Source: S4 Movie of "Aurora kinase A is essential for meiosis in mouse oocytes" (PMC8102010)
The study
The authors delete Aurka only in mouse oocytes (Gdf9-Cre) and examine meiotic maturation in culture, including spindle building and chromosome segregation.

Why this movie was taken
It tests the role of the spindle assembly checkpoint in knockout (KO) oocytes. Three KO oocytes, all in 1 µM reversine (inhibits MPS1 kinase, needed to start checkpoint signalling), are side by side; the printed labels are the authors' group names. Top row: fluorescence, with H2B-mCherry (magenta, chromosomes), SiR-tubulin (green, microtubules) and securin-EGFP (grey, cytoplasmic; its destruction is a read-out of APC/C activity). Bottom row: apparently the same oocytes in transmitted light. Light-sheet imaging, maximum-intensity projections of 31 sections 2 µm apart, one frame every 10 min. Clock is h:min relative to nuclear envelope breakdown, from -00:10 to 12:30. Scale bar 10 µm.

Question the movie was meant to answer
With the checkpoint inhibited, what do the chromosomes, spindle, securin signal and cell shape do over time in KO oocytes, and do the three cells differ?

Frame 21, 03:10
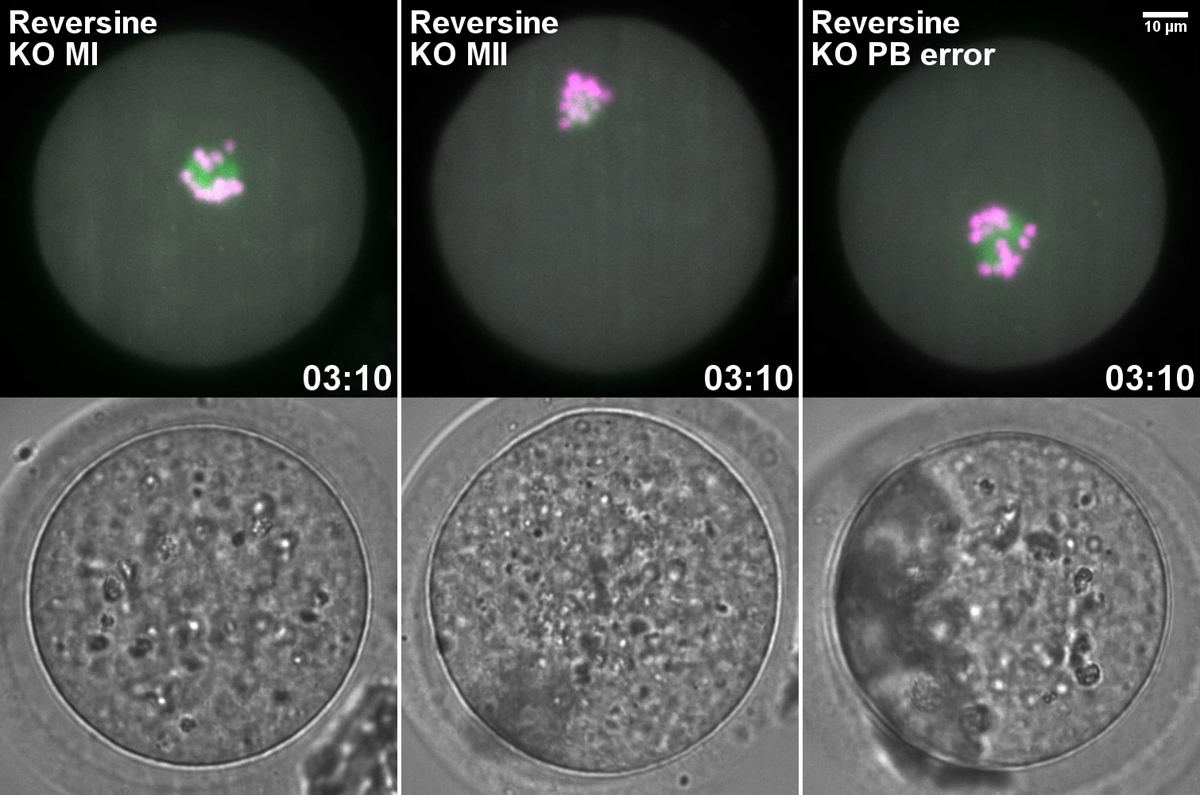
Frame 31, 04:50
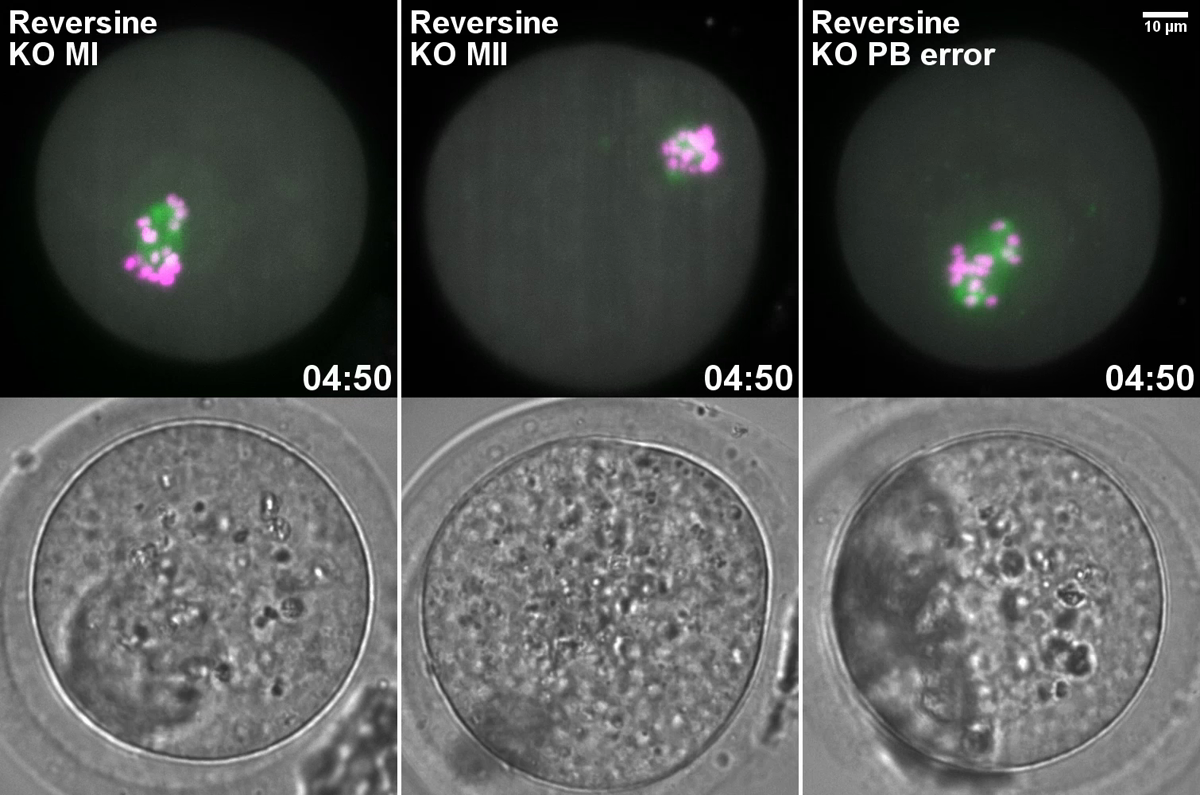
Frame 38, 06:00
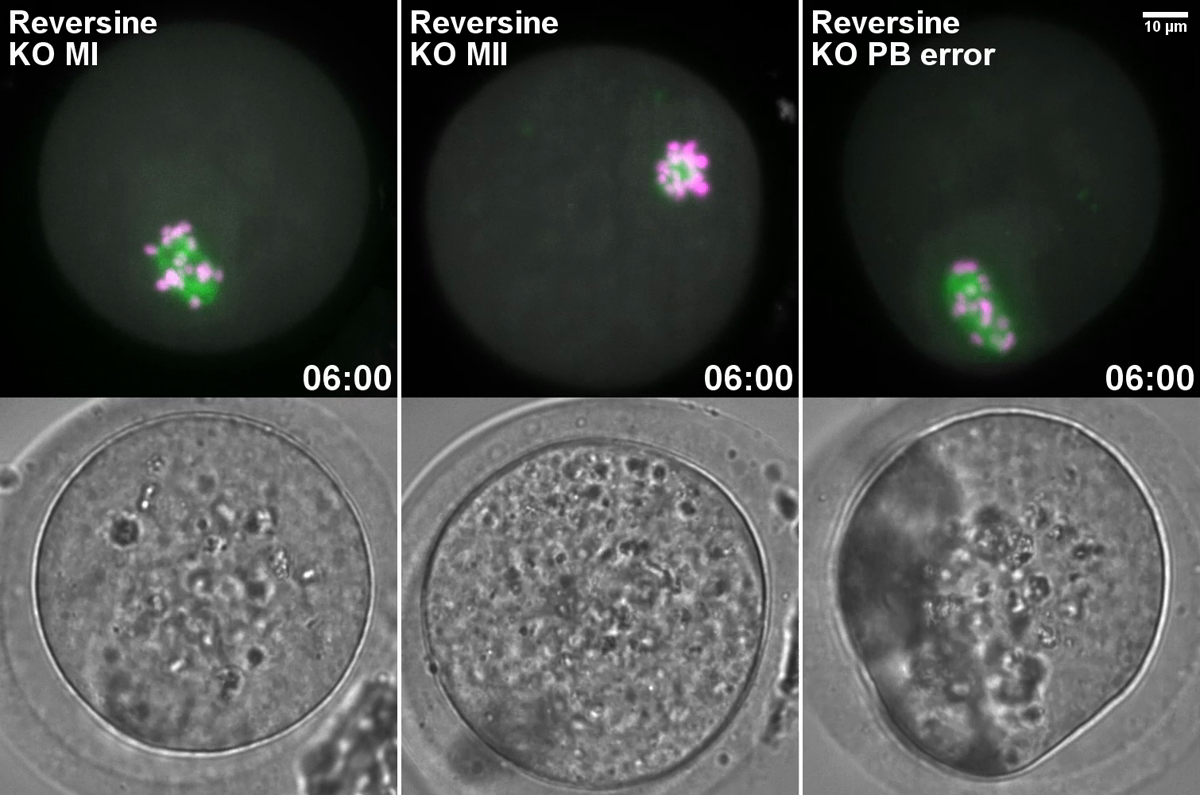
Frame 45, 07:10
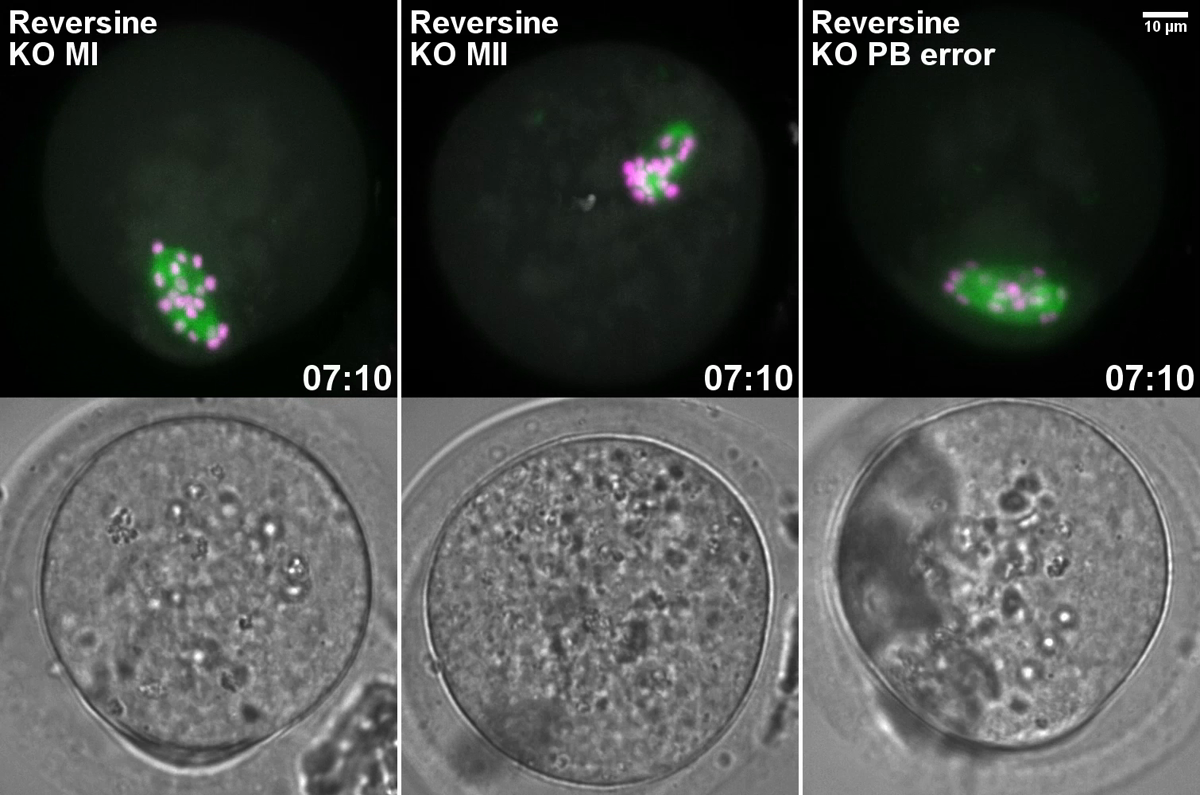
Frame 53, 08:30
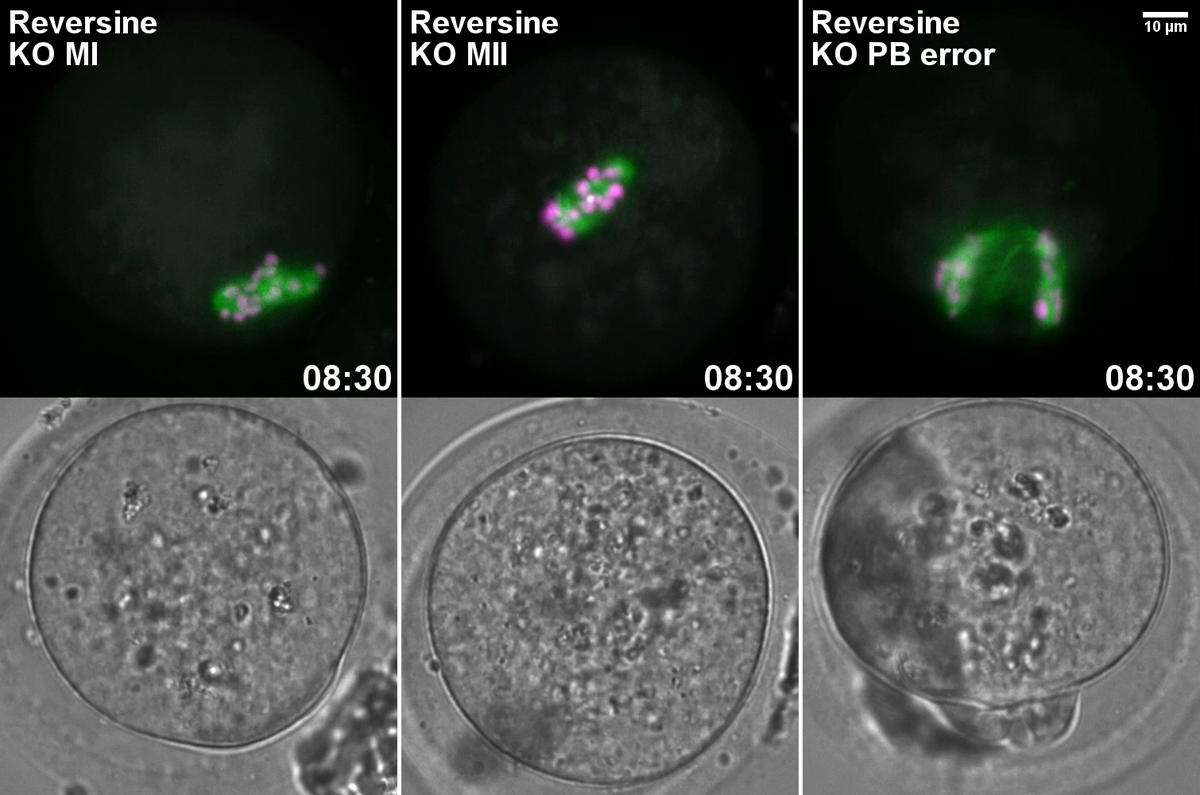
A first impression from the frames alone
Cells make repeated polar body attempts, each ending with spindle rotation or shortening. Seen: the first oocyte bulges at about 04:40-05:50, retracts by 06:00 with a shorter spindle, bulges again at about 07:00-07:40, and flattens as the spindle turns parallel to the cortex. The third becomes pear-shaped around 05:30-06:00, loses the bulge as its spindle turns parallel, and protrudes again at 08:30. Two of three cells therefore retry hours later. Inference: the bulge may depend on continuous end-on delivery of chromatin or spindle signals, and collapse when the spindle tips over; alternatively CDK1/APC/C activity fluctuates under weak control.

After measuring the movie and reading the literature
Aurora-A-null egg cells bulge before chromosomes part
In three of four measurable mouse egg cells lacking Aurora kinase A, a bulge formed near the chromosomes without any chromosome separation, and the supposed repeated polar-body attempts are partly a viewing effect: one bulge appears to move out of side view, and the other outlasts the spindle's turn by about an hour.

What could not be tested comes first. Only projections are supplied, so 3D tilt, true bulge height and whether cell 1 truly retracts are unresolved. There is no actin, Ran or CDK1 marker, so cause is untested.

The first reader saw two Aurka-null oocytes in reversine bulge, lose the bulge as the spindle turned, and retry. The bulges are real, visible in fluorescence and transmitted light. The claimed link to rotation held cleanly in neither of 2 cells.

In oocyte 1 the outline bulges 3.5 µm at 05:50, is round from 06:00 to 06:50, and bulges 2-2.8 µm from 07:00 to 07:30. From 04:40 the bulge is a disc on the cell face that slides to the lower edge with the spindle. When the profile bulge vanishes, face shading returns, clearly by 06:20. The projected spindle shortens and lengthens in step. One wandering bulge is the simplest account, but the 06:10 disc value is at baseline, so partial flattening is possible.

In oocyte 3 the bulge peaked at 7.7 µm. The spindle went parallel by 06:10, yet about 5.5 µm remained until 07:00, then declined. The 08:20-08:30 protrusion accompanies chromosome separation and leads to the failed cytokinesis the paper calls 'PB error'.

I then measured every outline-readable cell one way. Without anaphase, 3 of 4 knockout oocytes bulged above 2.5 µm (3.0, 7.1, 5.0) and 0 of 2 wild types did (1.5, 1.0). The fourth knockout, oocyte 2, stayed within its noise. The untreated knockout bulged with 0.90-0.95 of its securin and a ball-like spindle, so in that one cell reversine, major APC/C activity and a long spindle were not needed.

Chromosomes near the cortex are the likely trigger (inferred), since chromatin can polarise the cortex without microtubules. Proximity alone fails, however: oocyte 2 sat at 0.67 of the radius and late oocyte 1 at 0.8 with little bulge, and a KO+Aurkb cell held its chromosomes at the edge for hours without an obvious one. The wild-type spindle centres never came as near, so genotype and position are confounded. CDK1 weakening is a serious second factor.

The source describes post-anaphase retraction only, and its stills omit the peak bulges. The nearest paper reports that normal protrusion never precedes anaphase but can be uncoupled from segregation by CDK1 inhibition, and notes earlier contrary findings. What remains new is small: a pre-anaphase, slowly fading bulge in three Aurka-null oocytes.

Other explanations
1) First reader's: bulge needs end-on delivery and collapses on tipping. Against: cell 3 keeps 24-27 px for about 50 min at 85-88 deg, and the untreated KO bulges with no long axis. For: rotation precedes the decline in both cells, so a slow effect is not excluded. 15%. 2) Partial or fluctuating CDK1/APC-C activity. For: CDK1 inhibition gives protrusion without segregation, and it could be the missing second condition. Against fluctuation: sampled securin falls smoothly. Against need for APC/C: untreated KO bulges at about 0.95 securin. CDK1 not measured. 25%. 3) Spindle pushing. For: cell 3 bulge grows with an end-on spindle reaching 126 px. Against: persistence when parallel. Untested; included in the rest. 4) Whole-cell rolling. Landmarks stay by eye 05:10-06:40 in cell 1; automated tracking failed, so modest tilt is open. 10%. 5) Artefact: bulges are visible independently in transmitted light, so they are real; the count of two attempts in cell 1 is doubtful.

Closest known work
Nearest: PMC6168559 (opened): mouse meiosis I protrusion first appears in anaphase, never before (20 of 20 normal oocytes), and CDK1 inhibition gives protrusion without segregation. Same: protrusion uncoupled from segregation. Different: no CDK1 inhibitor here, Aurka KO, and slow regression. It also notes conflicting earlier work placing MI protrusion in metaphase with a parallel spindle, so pre-anaphase protrusion itself is not new. What is left as new: its occurrence and slow fading in Aurka KO oocytes. PMC3179692 (opened): chromosome-induced cap protrudes without spindle microtubules in activated MII eggs. PMC3690527 (opened): Ran-GTP/Cdc42 polarity follows chromosomes without microtubules; Cdc42 dispensable for the first polar body. PMC8448345 (opened): in anaphase II one protrusion collapses as its chromatids move inward. PMC8102010 (opened): the source. PMC7341875, PMC3220673, PMC10569601: abstracts only, not the same event.

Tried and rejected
Gradient outline locked onto the spindle edge; replaced by an outside-in threshold with fixed radius and a uniform version for all seven panels. First spindle PCA fragmented. Free circle fits drifted in cell 3. Vesicle phase correlation gave inconsistent jumps; rolling judged by eye. Outlines after about frame 47 are noisy because securin is dim. S1 KO and S2 have no cytoplasmic outline, so they were judged by eye. The earlier idea that chromosome proximity alone explains the bulge was dropped after checks.

